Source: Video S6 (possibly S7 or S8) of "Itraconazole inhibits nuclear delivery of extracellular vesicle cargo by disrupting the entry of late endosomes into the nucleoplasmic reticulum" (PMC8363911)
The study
The authors study how cargo of extracellular vesicles taken up by cells reaches the nucleus, and test whether the antifungal itraconazole (ICZ) affects this. They are interested in late endosomes and in nuclear envelope invaginations (NEI), which form the nucleoplasmic reticulum.

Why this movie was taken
It belongs to a live-imaging set in a second cell type, human melanoma FEMX-I cells, treated for 5 h with DMSO (solvent control), 10 µM ICZ or 10 µM hydroxy-ICZ, its main metabolite. VAP-A-GFP (green) marks an endoplasmic reticulum protein also used to show NEI; Rab7-RFP (red) marks late endosomes. Single panel, one confocal optical section (0.2 µm), 60x objective, one frame every 60 s for 10 min; clock in min:s. Scale not given.

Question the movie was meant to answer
Where are the Rab7-RFP late endosomes relative to the VAP-A-GFP membranes, including any NEI, and how do they move over 10 min under this treatment?

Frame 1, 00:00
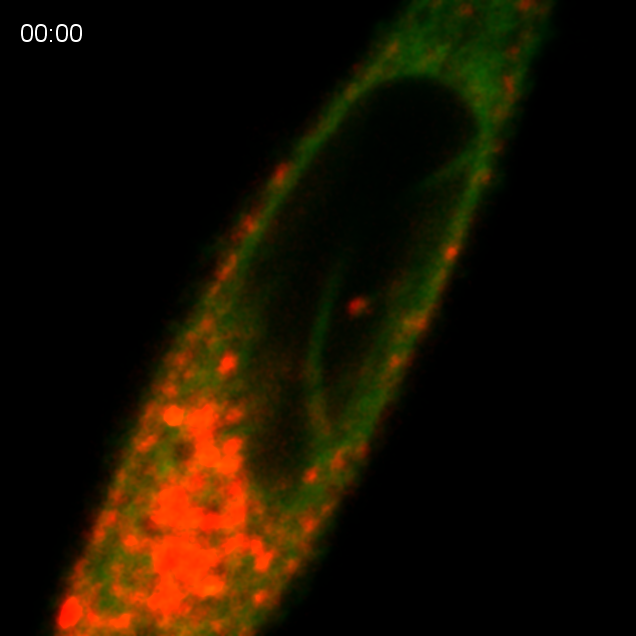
This spindle-shaped melanoma cell keeps most of its late endosomes in a dense Rab7 cluster at one end of its elongated nucleus, probably around the microtubule-organizing centre, where dynein gathers them; microtubules are not labelled. Smaller Rab7 carriers are scattered through the thin cytoplasm flanking the nucleus.

VAP-A marks the ER, which is continuous with the outer nuclear membrane, so it outlines a nucleus that otherwise excludes both markers. A thin VAP-A strand enters from the end near the cluster and runs lengthwise through the nuclear interior, and a fainter one slants in from the side near the opposite end. These are probably nuclear envelope invaginations, folds that bring cytoplasm and ER deep into the nucleus. One Rab7 spot lies within the nuclear outline, clear of the long strand but partly overlapping the inner end of a third, short VAP-A streak that points to the nearer nuclear flank. The endosome therefore probably sits at the tip of its own small fold; overlap in one section does not show that it is tethered there.

In other work, VAP-A tethers Rab7 late endosomes through oxysterol-binding-related proteins such as ORP1L (PMC4906411) and ORP3 (PMC10415338). The study asks whether such contacts place endosomes in invaginations to deliver vesicle cargo, and whether itraconazole prevents this. The next ten minutes should show whether this endosome stays, but this cell's treatment is uncertain.

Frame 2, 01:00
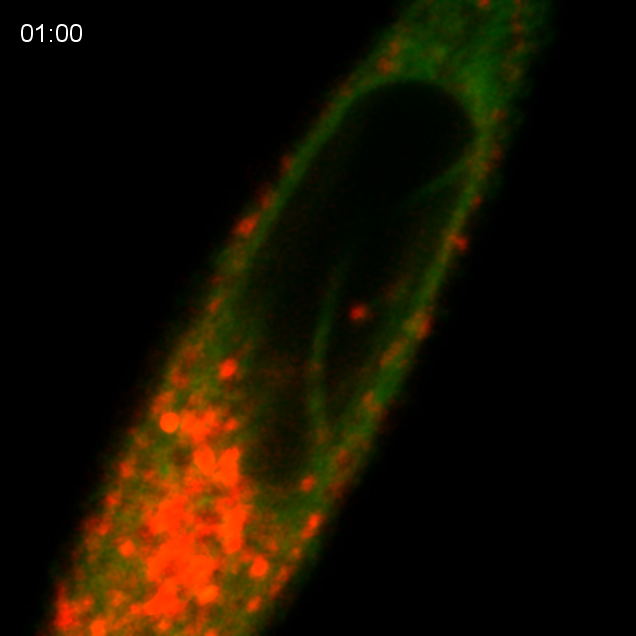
The endosome inside the nuclear outline stayed at the inner end of its short VAP-A streak over this minute. It shifted slightly, but so did the nuclear rim and the long VAP-A strand, and the cytoplasmic cluster moved a similar distance along the cell's long axis. Shared motion of the whole region therefore does not yet show a special coupling to the nucleus. The streak still reaches back toward the nearer flank, which favours an endosome held in, or against, a small fold. All the VAP-A strands persist, as expected of stable invaginations, and the slanting one can be followed further inward. A weak Rab7 spot now lies on the long strand at its bend.

The cytoplasmic carriers are more mobile. Small Rab7 carriers along the nuclear flanks have a new arrangement, probably from motor-driven runs on microtubules, but a 60 s gap is too long to match them one to one. Within the cluster, gaps open near its nuclear side, resolving individual large endosomes. Part of this is probably local jostling, with some endosomes leaving the thin section, but Rab7 signal that saturated here has also weakened slightly, which alone would make the cluster look less solid. One large endosome near the nucleus moved only with its surroundings.

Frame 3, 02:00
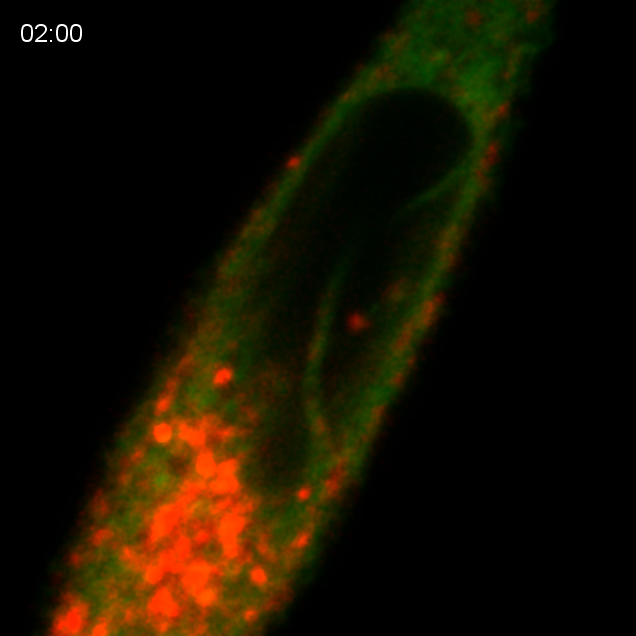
Rab7 signal now appears at several points along the long VAP-A strand, both on its inner half and close to where it enters the nucleus. Small late endosomes are probably lying in or against this fold, since the same strand was almost free of Rab7 at 00:00, although they could also have come into the section. The larger endosome inside the nuclear outline keeps its place at the inner end of its own VAP-A streak, which now looks beaded and reaches back to the nearer flank. It moves only with the shift that the nucleus and cytoplasm share. This strengthens the case for confinement or tethering in a small fold. Its weaker Rab7 signal probably means it moved slightly out of the thin section; loss of Rab7 is possible but less likely. The strands persist, supporting stable envelope folds.

Large endosomes on the nuclear side of the cluster keep their relative positions while the whole group moves together, perhaps held by crowding or ER contacts. Deeper in the cluster, the Rab7 mass separates into more distinct endosomes, through local rearrangement, a change in focus, or simply its fading signal. The flanking carriers turn over most, with bright ones beside the nucleus no longer in place, consistent with microtubule transport or passage out of the section.

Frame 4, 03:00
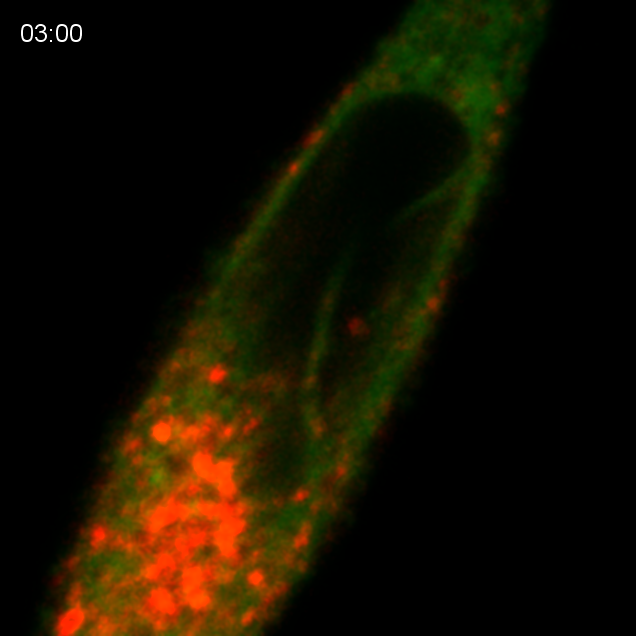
Rab7 signal on the long VAP-A strand is now clear, as spots at its bend, further in, and near its entry into the nucleus. Small late endosomes are probably within or against this fold, though one thin section cannot tell these apart. The larger endosome inside the nuclear outline still holds its place after three minutes, again moving only with the nucleus. Its own VAP-A streak remains as faint beads leading to the nearer flank. Its Rab7 signal has weakened further, most simply because it is slipping out of this thin section, since the faint Rab7 patch nearer the nuclear rim has dimmed too. The inner ends of the long and slanting strands can be followed further and almost meet, so they may be parts of one curved fold. VAP-A and Rab7 haze over the nuclear lobe facing the cluster has also risen, as a small change of focal plane would produce.

In the cluster, two large neighbouring endosomes now abut with little gap between them. They could be docking, but fusion cannot be told from crowding at this resolution. The round endosome stays put, while the compact group beside it gives way to smaller spots reaching toward the nucleus, by local movement or a change of focal plane. The flanking carriers turn over again: a new elongated one lies along the nuclear side, consistent with microtubule transport.

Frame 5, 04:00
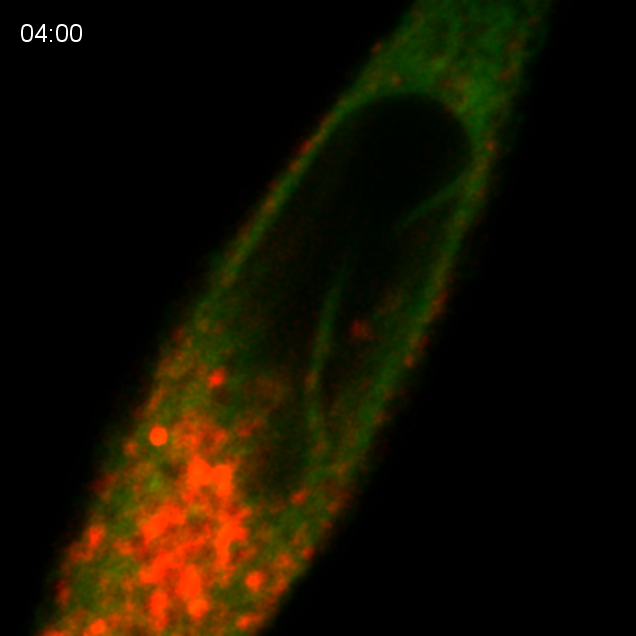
The endosome inside the nuclear outline keeps its station beside the long VAP-A strand for a fourth minute, which continues to favour confinement or tethering over free movement. Its Rab7 signal is now faint and ragged, and the inner end of its VAP-A streak is fading with it, probably because both are still leaving this section. The strands persist. On the long one, the Rab7 spot at the bend remains, while those further in and near its entry have largely gone, so endosomes are held for minutes at some sites along the fold but not at others.

In the cluster, the two abutting endosomes remain together but keep a notch between them. Full fusion would probably have rounded them into one body, so continued docking or crowding fits better. Just beyond them, the Rab7 band linking parts of the cluster has broken up, and VAP-A signal shows in the gap: endosomes shifted sideways or out of focus and ER occupies the space. The round endosome moved only slightly, while the brightest flanking carriers beside the nucleus are gone, again consistent with faster transport there.

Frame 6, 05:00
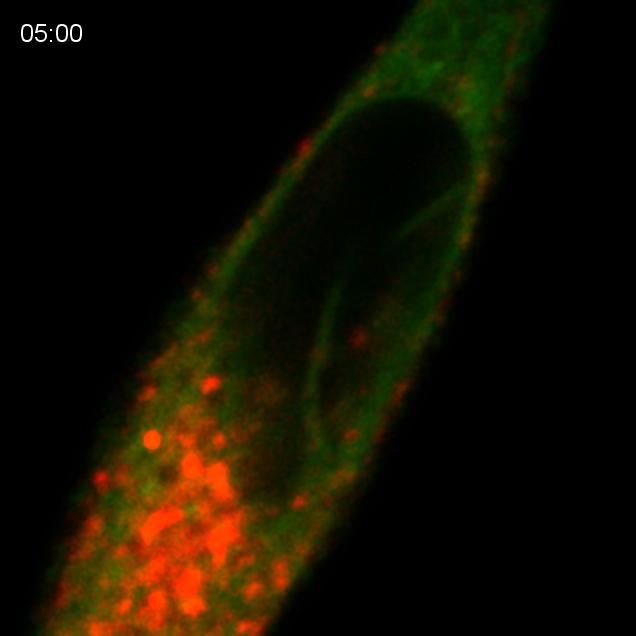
The two large endosomes that had abutted in the cluster are drawing apart, with only a thin Rab7 link left between them. This argues against completed fusion and fits transient docking or crowding, though brief exchange of contents cannot be excluded. The looser Rab7 mass on their nuclear side has thinned into a few small spots, through local movement or change of focus. The round endosome and the bright one nearer the nucleus shift together by a similar small amount, so they are carried with the surrounding cytoplasm rather than transported individually.

The endosome inside the nuclear outline again follows the nucleus and stays beside the long VAP-A strand. Its faint Rab7 signal is now more compact and no longer clearly fading, so the earlier idea of steady exit from the section is weakened. Both strands persist; the long one's inner tip is dimmer, probably from slight tilt out of focus. Small peripheral carriers turn over again.

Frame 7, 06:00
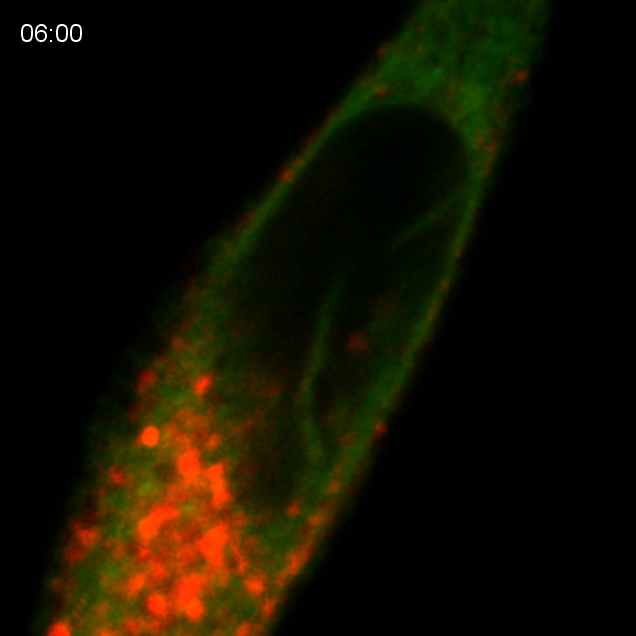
Two motions now separate in this cell: the nucleus shifts slightly toward the cluster, while the large endosomes beside it do not follow. The far nuclear end and the slanting VAP-A strand move together, and the endosome inside the nuclear outline moves in roughly the same direction, keeping its place beside the long strand. It is therefore coupled to the nucleus rather than to the cytoplasmic endosomes, which favours a fold or a tether. The VAP-A streak at whose tip it first lay now stops short of it in this section. Its Rab7 signal is weaker and more ragged again, so brightness is fluctuating, probably with focus. The long strand's inner tip is visible again, supporting tilt rather than retraction.

The cell edge beside the cluster and the adjoining nuclear lobe is spreading outward as a thin, faint margin that contains ER and a few late endosomes. This may be protrusion, or a lower, wider level of the cell coming into the section. In the cluster, the two formerly abutting endosomes stay apart, and the one nearer the nucleus now shows a waist. That could be two endosomes pressed together or one changing shape; fission is not shown. The round endosome hardly moves, while carriers along both flanks rearrange, again consistent with faster transport there.

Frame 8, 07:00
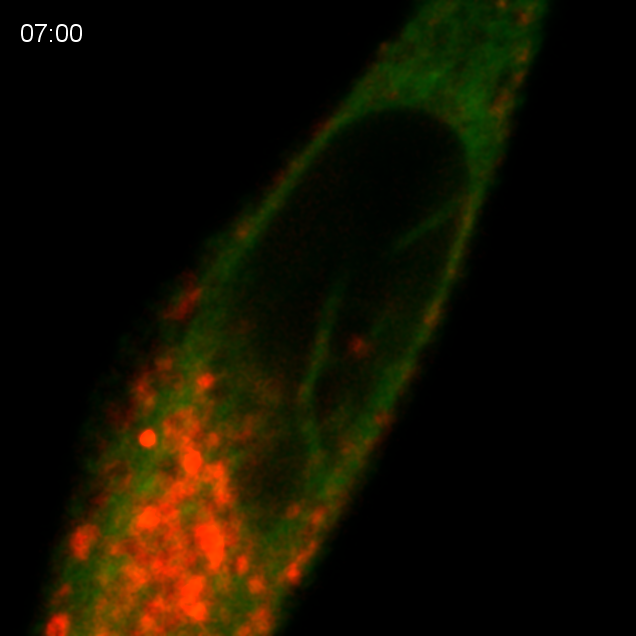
The faint margin on the flank beside the cluster spreads further outward, and a new dim group of Rab7 carriers lies within it beside the nucleus. Protrusion or a shift to a wider level of the cell could both do this.

The round endosome and the bright one nearer the nucleus, which shifted together earlier, now move slightly in opposite directions. Each is therefore not simply carried with the surrounding cytoplasm, though both stay within a small area, as crowding or ER contacts would allow. The waisted endosome has become dimmer and ragged, which fits several small endosomes pressed together better than one dividing, although a change of focus could do the same. Its neighbour has become more compact and sits close to it again, joined by a weak Rab7 bridge, so their contact appears reversible. Deeper in the cluster, an elongated Rab7 body is now a compact spot beside diffuse signal.

The endosome inside the nuclear outline moves slightly with the slanting VAP-A strand and keeps its place beside the long one. Its Rab7 signal has partly recovered, so the earlier weakening was probably focus, not Rab7 loss. The long strand is not a simple rod: a short VAP-A spur leaves it above the bend and a very faint thread crosses toward the nearer flank, so the fold probably branches. Flanking carriers turn over again.

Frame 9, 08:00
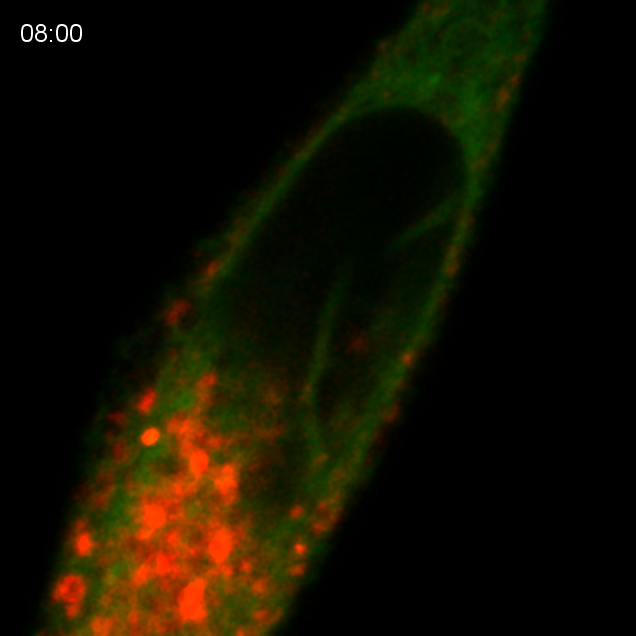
Several large endosomes in the cluster shift together by a small distance toward the side where the long VAP-A strand enters, while the nucleus and both strands stay nearly still. The shift is uneven: endosomes deeper in the cluster move more than the round one, and one at the cell edge hardly moves. This suggests local cytoplasmic flow or a shared pull through microtubules or ER, rather than whole-cell drift. One elongated endosome becomes more compact, by reshaping or a change of focus, and the round one looks slightly oval.

At the cell edge, a large endosome now appears as a Rab7 ring around a dim centre, as expected when Rab7 coats the limiting membrane and not the lumen.

The endosome inside the nuclear outline keeps its place beside the long strand, without clear VAP-A around it in this section now. Its Rab7 signal dims again, so last minute's recovery was temporary, probably focus. A separate Rab7 spot marks the long strand at its bend, the place where Rab7 signal was also seen in earlier minutes, so late endosomes probably revisit or stay at this point of the fold. Flanking carriers turn over again, though the dim edge group beside the nucleus persists in more compact form.

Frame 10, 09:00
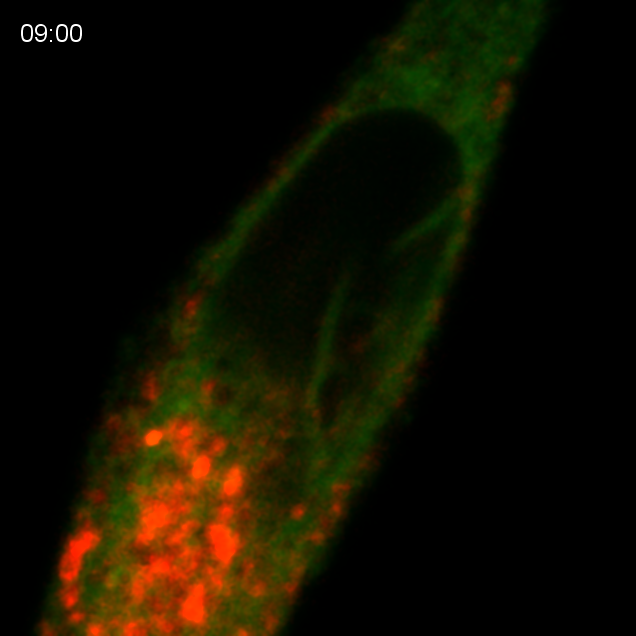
The nuclear lobe facing the cluster changes most inside the nuclear outline: VAP-A and Rab7 haze covers much of it, while the far part of the nucleus stays dark. The cluster, which is still edging toward the strand side, may be pressing on this lobe, or the section may now graze its surface. Both VAP-A strands persist, and a thin VAP-A thread now crosses more clearly from the long one toward the nearer flank, so the invagination probably branches. The endosome beside the long strand is barely detectable at its usual place. It probably lies mostly out of this section, since its signal has recovered before, but departure cannot now be excluded.

The endosomes at the cell edge beside the cluster also reorganize. The Rab7 ring and the smaller endosome next to it are replaced by one long, bent Rab7 body lying between their former positions. The two may have been brought together and be docking, stretching or fusing, but overlap of separate endosomes or arrival of another is equally possible after a 60 s gap.

Within the cluster, the endosome facing the nucleus separates from its ragged surroundings into a compact oval, and its neighbour deeper in becomes broader and wedge-shaped, by local regrouping or a change in focus. The round endosome stays near its place, fitting loose confinement. Flanking carriers turn over again, although one spot on the opposite side of the cluster holds its position.

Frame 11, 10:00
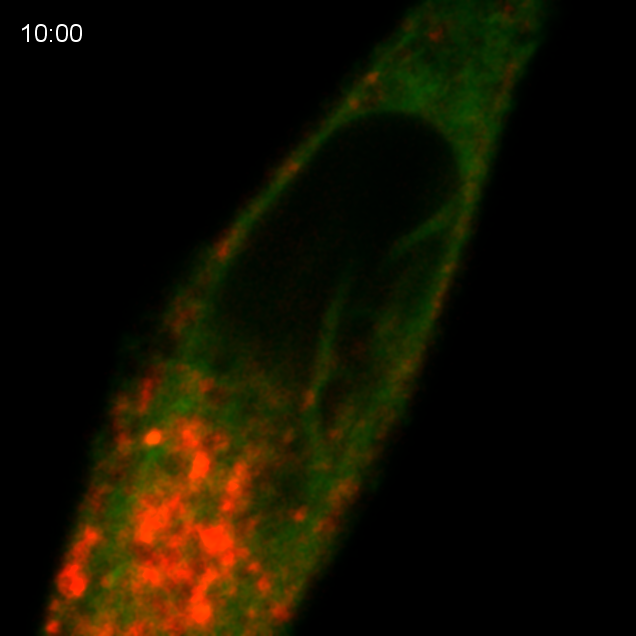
A Rab7 spot is now the brightest yet on the long VAP-A strand, at its bend and well inside the nuclear outline. It is probably a late endosome in or against the fold, at a site where weaker Rab7 signal has recurred, but one section cannot show entry or tethering. The endosome beside the strand remains barely detectable at its usual place. Around it, the long strand, a side spur above the bend and a thin crossing thread now outline a VAP-A mesh, so these invaginations are probably branched. Both main strands persist, so the folds outlast the ten minutes, whereas flanking carriers turn over again. Haze still covers the nuclear lobe facing the cluster.

The long Rab7 body at the cell edge resolves into a rounded endosome with a dim centre and a dimmer trail of Rab7 leading toward the nucleus, still linked to it. This fits temporary apposition or overlap better than completed fusion, though a tubule drawn from one endosome could look similar. Likewise, the compact oval facing the nucleus is now a short chain of spots, so it was probably several endosomes grouped together, although tubulation or a focus change could do the same. Its deeper neighbour is broader and blockier, while the round endosome holds its place. Without a confirmed treatment, this movie alone cannot show a drug effect.

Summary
This melanoma cell gathers most Rab7 late endosomes beside one end of its nucleus, probably by dynein transport toward the microtubule-organizing centre. VAP-A marks the ER, which is continuous with the outer nuclear membrane, and two VAP-A strands cross the nuclear interior throughout (00:00-10:00), probably as envelope invaginations. A third, short VAP-A streak reaches in from one flank, and one Rab7 endosome sits at its inner end (00:00-03:00). This endosome stays near the same place in the nucleus but loses most of its signal, unevenly, by 09:00-10:00. Whole-cell Rab7 signal falls only about a quarter, so bleaching alone does not explain this; focus is more likely than departure.

Nucleus and cluster first move together along the cell's axis. After about 05:00 the cluster stops and edges sideways, while the nucleus continues almost as far again. From 05:00 to 07:00 the flank beside the cluster spreads as a faint margin. Within the cluster, large endosomes jostle. Two abut at 03:00, separate from 05:00 and come close again at 07:00; at the cell edge, a long Rab7 body at 09:00 partly resolves at 10:00. These contacts look reversible, and fusion is not shown. Small flanking carriers change arrangement almost every minute, consistent with microtubule transport. The cluster also looks less solid with time, at least partly because its saturated Rab7 signal fades.

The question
The movie answers this partly. Most late endosomes lie among ER in the juxtanuclear cytoplasm, where large ones keep their neighbours and small flanking ones move faster. One endosome inside the nuclear outline partly overlaps its own VAP-A streak early on, a little more than one endosome width from the long strand. Rab7 also marks the long strand itself: almost absent at 00:00, at several points by 02:00-03:00, then recurring at the bend, brightest at 10:00. Late endosomes are therefore probably in or against these folds, but overlap in one section does not show tethering, and no endosome is seen entering.

Two sibling cells of this set give a comparison: one carries Rab7 along most of a thick fold with a lasting spot at its tip, while the other has folds without clear Rab7 spots. This cell lies between them. In other work itraconazole, but not its hydroxy metabolite, keeps late endosomes out of such folds (PMC10415338), so the cell lacking Rab7 there may be the itraconazole one. That is a guess; with treatments unconfirmed and one cell each, no drug effect can be judged.

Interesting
The invagination looks branched. A spur leaves the long strand above its bend, a thin thread crosses toward the near flank (clearest at 09:00-10:00), and the inner ends of the long and slanting strands nearly meet at 03:00 and again at 10:00. They could be one connected fold. Low confidence on growth, since the visible ends come and go as focus would make them. Fast z-stacks with a lamin marker would test it.

VAP-A and Rab7 haze over the cluster-facing nuclear lobe rises by 03:00, recedes by 07:00 and returns at 09:00-10:00. The cluster may be indenting the nucleus, or the section may graze its surface; the rise and fall and the widening cell margin favour a change of focal plane. Three-dimensional imaging with a centrosome marker, then brief nocodazole, would distinguish these and test for microtubule force.

A cell-edge endosome shows a Rab7 ring at 08:00 and a dim centre again at 10:00. Some late endosomes may be enlarged. The ring is fairly certain, its cause is not: Rab7 overexpression is possible, as is cholesterol loading if this cell received itraconazole, which inhibits NPC1 in other work (PMC6952396). Endogenous Rab7 and filipin staining across treatments would test both.

